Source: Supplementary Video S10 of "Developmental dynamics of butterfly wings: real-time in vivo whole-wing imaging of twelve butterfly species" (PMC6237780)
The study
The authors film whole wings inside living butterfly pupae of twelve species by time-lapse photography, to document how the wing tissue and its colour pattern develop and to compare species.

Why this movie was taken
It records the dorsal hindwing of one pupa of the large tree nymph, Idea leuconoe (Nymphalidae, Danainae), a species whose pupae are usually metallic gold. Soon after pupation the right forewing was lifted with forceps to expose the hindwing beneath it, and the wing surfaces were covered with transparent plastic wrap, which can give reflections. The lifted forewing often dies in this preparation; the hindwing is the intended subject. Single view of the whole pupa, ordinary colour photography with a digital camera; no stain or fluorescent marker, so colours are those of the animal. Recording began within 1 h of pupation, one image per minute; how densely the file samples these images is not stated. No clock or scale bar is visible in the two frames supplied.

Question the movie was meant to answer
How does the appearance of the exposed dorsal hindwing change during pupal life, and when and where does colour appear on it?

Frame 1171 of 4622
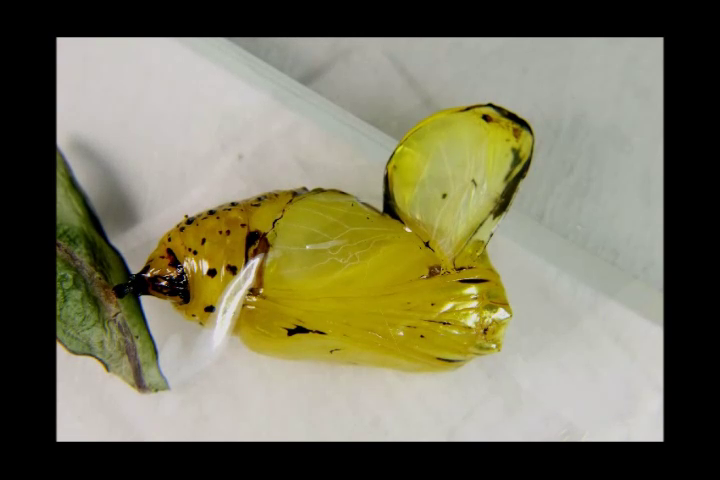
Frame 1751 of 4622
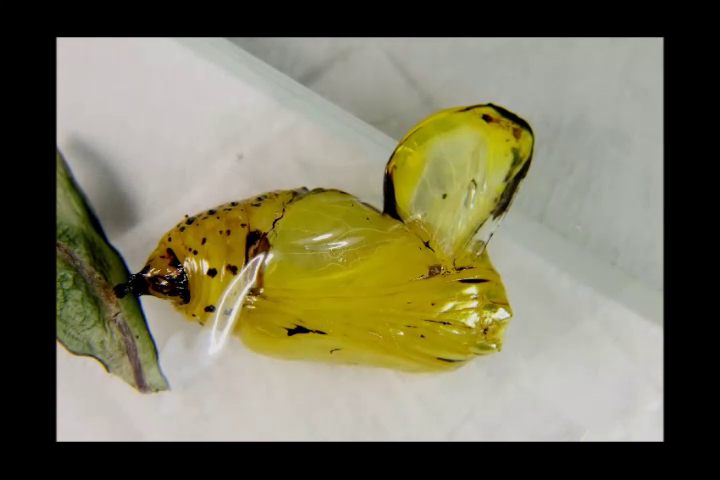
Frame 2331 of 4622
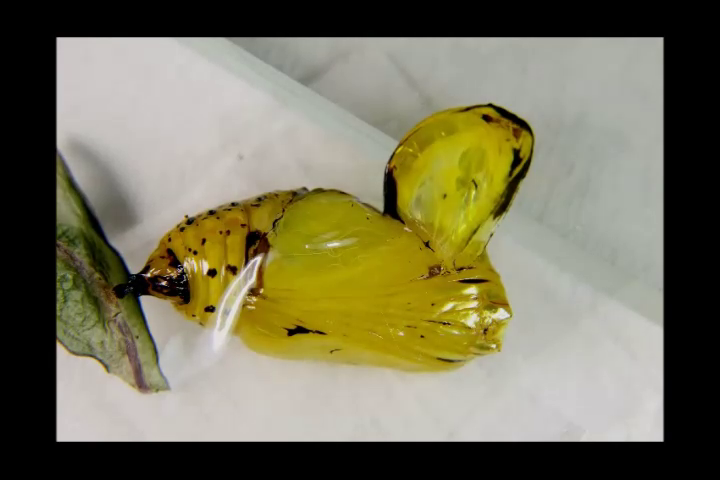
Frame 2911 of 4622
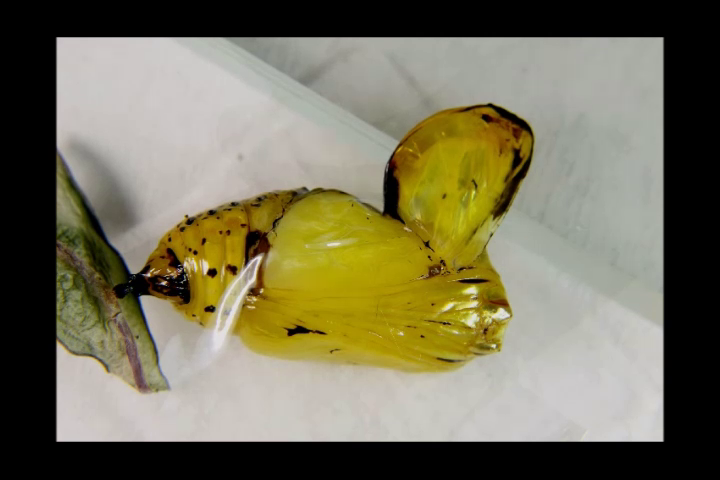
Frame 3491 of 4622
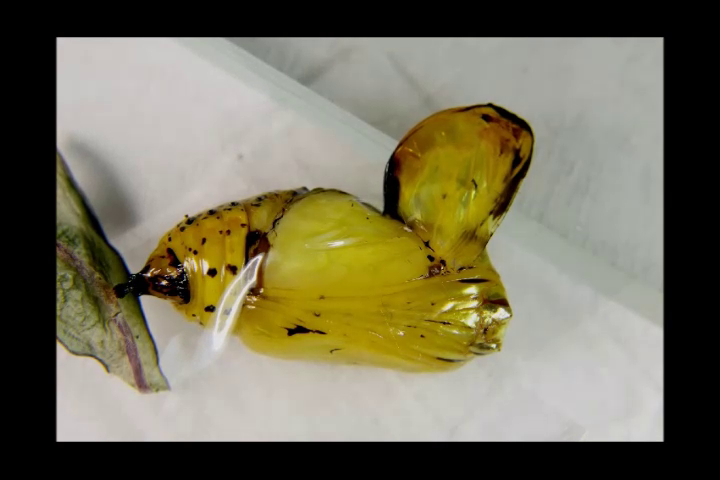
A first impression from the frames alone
Two abrupt filling events push yellow fluid into both exposed wings, separated by a partial clearing. Seen: between 1849 and 1981, and again between 2113 and 2245, the lifted forewing gains much more yellow; the notes time the surges near 1910 and 2160, with small simultaneous hindwing changes. Known: insect pupae show episodic abdominal pressure pulses and heartbeat reversals that move haemolymph. Inference: shared steps imply a pressure or circulation event reaching both wing bases, and show that the lifted wing was still open to the body cavity. Each step lasts far longer than a heartbeat, so it may mark a switch in circulatory state. They also come not long before the hindwing turns cream, which may or may not be linked.

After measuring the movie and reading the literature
Yellow fluid twice suddenly floods a lifted wing
In one living butterfly chrysalis whose forewing had been folded out under plastic wrap, yellow fluid flooded that wing abruptly twice, but the matching change on the hindwing is mostly the wrap's reflection shifting, so whether the animal or the wrap caused the surges is untested.

What cannot be settled comes first. This is one operated pupa, and neither body pressure nor the position of the plastic wrap was recorded, so the cause of the surges is untested.

What is seen is firm for the forewing. The lifted wing, a thin translucent bag beside the exposed hindwing, filled abruptly with yellow at two of two claimed times. Between frames 1905 and 1913 the base turned yellow, the centre following; a slower surge began at 2153. Mean blue optical density rose from 1.67 to 2.09 and later to 2.69, and the loss was of blue light alone, as yellow fluid predicts. Background, leaf and framing stayed still. Clearing in between is clear at the base but negligible over the whole wing.

The claim that fluid entered both wings does not stand. The hindwing's apparent yellowing is centred on the wrap's white reflections. There the light lost was white, with red and blue falling together as in known wrap glare, not as in the forewing. Elsewhere the hindwing darkened beyond its usual range, but its blue signal is at the floor, so fluid there is neither shown nor excluded.

The wrap therefore shifted or bent at both surges: four of four glare patches stepped down. In the second, glare was 31-50% through its change when the forewing was 7-16% through, mildly favouring a wrap that slipped or re-wetted; the first was too fast to order. Much argues against a steady coupling. A third abrupt forewing change, a clearing near 1065, has a clear glare step in only one of four patches; other glare steps lack forewing steps; and the correlation in recovery weakens when detrended, is negative in the centre, and reverses after 2300. A body-driven surge bulging the wrap remains possible: body marks mostly moved no more than 0.2 px, and abdominal contrast rose after the first surge but not alike after the second.

Nothing similar appears in three other lifted-wing movies or the intact Idea pupa beyond small early changes; S3 was unusable.

The paper reports only hindwing colouring here; Fig. 7b is cropped to the hindwing, and Fig. 11 ends slow contractions near 3,000 min. The nearest opened work, on J. orithya, describes synchronous wing contractions of 10-20 min ending by about 80 h. Here the events fall near days 5-6, if the inferred 4 min per frame is right. What is left as new is two abrupt forewing fillings in one pupa, possibly caused by the preparation.

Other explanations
1) Circulatory or pressure event of the animal (~35%). For: base filling, net gain, distal hindwing darkening outside glare, and anterior abdominal contrast rising over ~1930-1990 (red 140 to ~149). Against: that abdominal change follows by ~20-80 frames, does not repeat with the same sign at event 2, and sits near the film strip; body marks and outlines move <=0.2 px apart from one abdominal mark beside the film strip (+0.36 px at event 1); measurable hindwing change is white glare.
2) Local rupture in the dying forewing (~8%). For: the wing is browning, and the hindwing shows no demonstrated fluid. Against: simultaneous glare change over the hindwing and beside the abdomen; inflow at the base.
3) Camera, lighting or encoding (<3%): static background, leaf and framing.
4) Known slow wing contractions (~2%): published cycles are roughly 10-60 min and end by 71-80 h.
5) Pigment deposition (<2%): abrupt and partly reversible at the base.
The possible link to the hindwing turning cream rests on timing only; paling rises gradually from ~2300.

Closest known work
Nearest opened: PMC3931798 (passages; J. orithya): forewing and hindwing contract synchronously in lifted wings under wrap or glass, cycle 10-20 min, 20-80 h. Same: shared motion of both exposed wings. Different: far faster and earlier, no reported yellow filling.
PMC8776771 (passages; Saturnia MRI): late redistribution of body fluid, withdrawal from appendage sheaths, air-sac compressions 10-20 per hour proposed to drive exposed-wing pulsing; no abrupt wing refilling with hours-long recovery seen in the passages.
PMC8320941 (passages; Z. maha): contractions 14-71 h, 1-5 per hour.
PMC3061581 (passages; Manduca MRI): haemolymph enters space left by compressing air sacs, over seconds.
PMC6237780 (source, opened): no such surges reported.
PMC2944847, PMC6465363 (abstract openings only): abdominal contraction moving haemolymph; pressure compartments in a beetle.
Left as new: only two abrupt forewing fillings in one operated pupa, cause unknown. Eight searches of openly licensed titles and abstracts gave nothing closer.

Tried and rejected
Whole-image change, camera shift, splice: rejected. Hindwing yellow gain as fluid: on glare pixels the loss is white, like film glare; the halo class is affected by dark-end clipping, as is the glare control there (dR/dB 1.75 and 3.69; control 3.10 and 4.35), and blue-floor pixels are blind, not negative. The small slow hindwing yellowing near 1750 is blue-selective (dR/dB -0.16), so the test can see real yellowing.
Body swelling: marks and outlines mostly <=0.2 px; a bulge toward the camera remains possible. Forewing spot moved 0.2-0.5 px and returned, but is contaminated by changing yellow; one abdominal mark moved +0.36 px at event 1 but lies beside the glare strip; the hindwing mark was too noisy.
Other glare steps with no forewing step exist: elbow and lower streak rising at ~2097, lower at 1561, upper at 1249 and 1513, forewing base at 569 and 1761; conversely forewing-base yellow fell at 769 without glare. Most are rises of slow slopes.
A detector peak at ~1617 includes body-wide flicker and was not counted. A check ran out of memory and was rerun as a check.

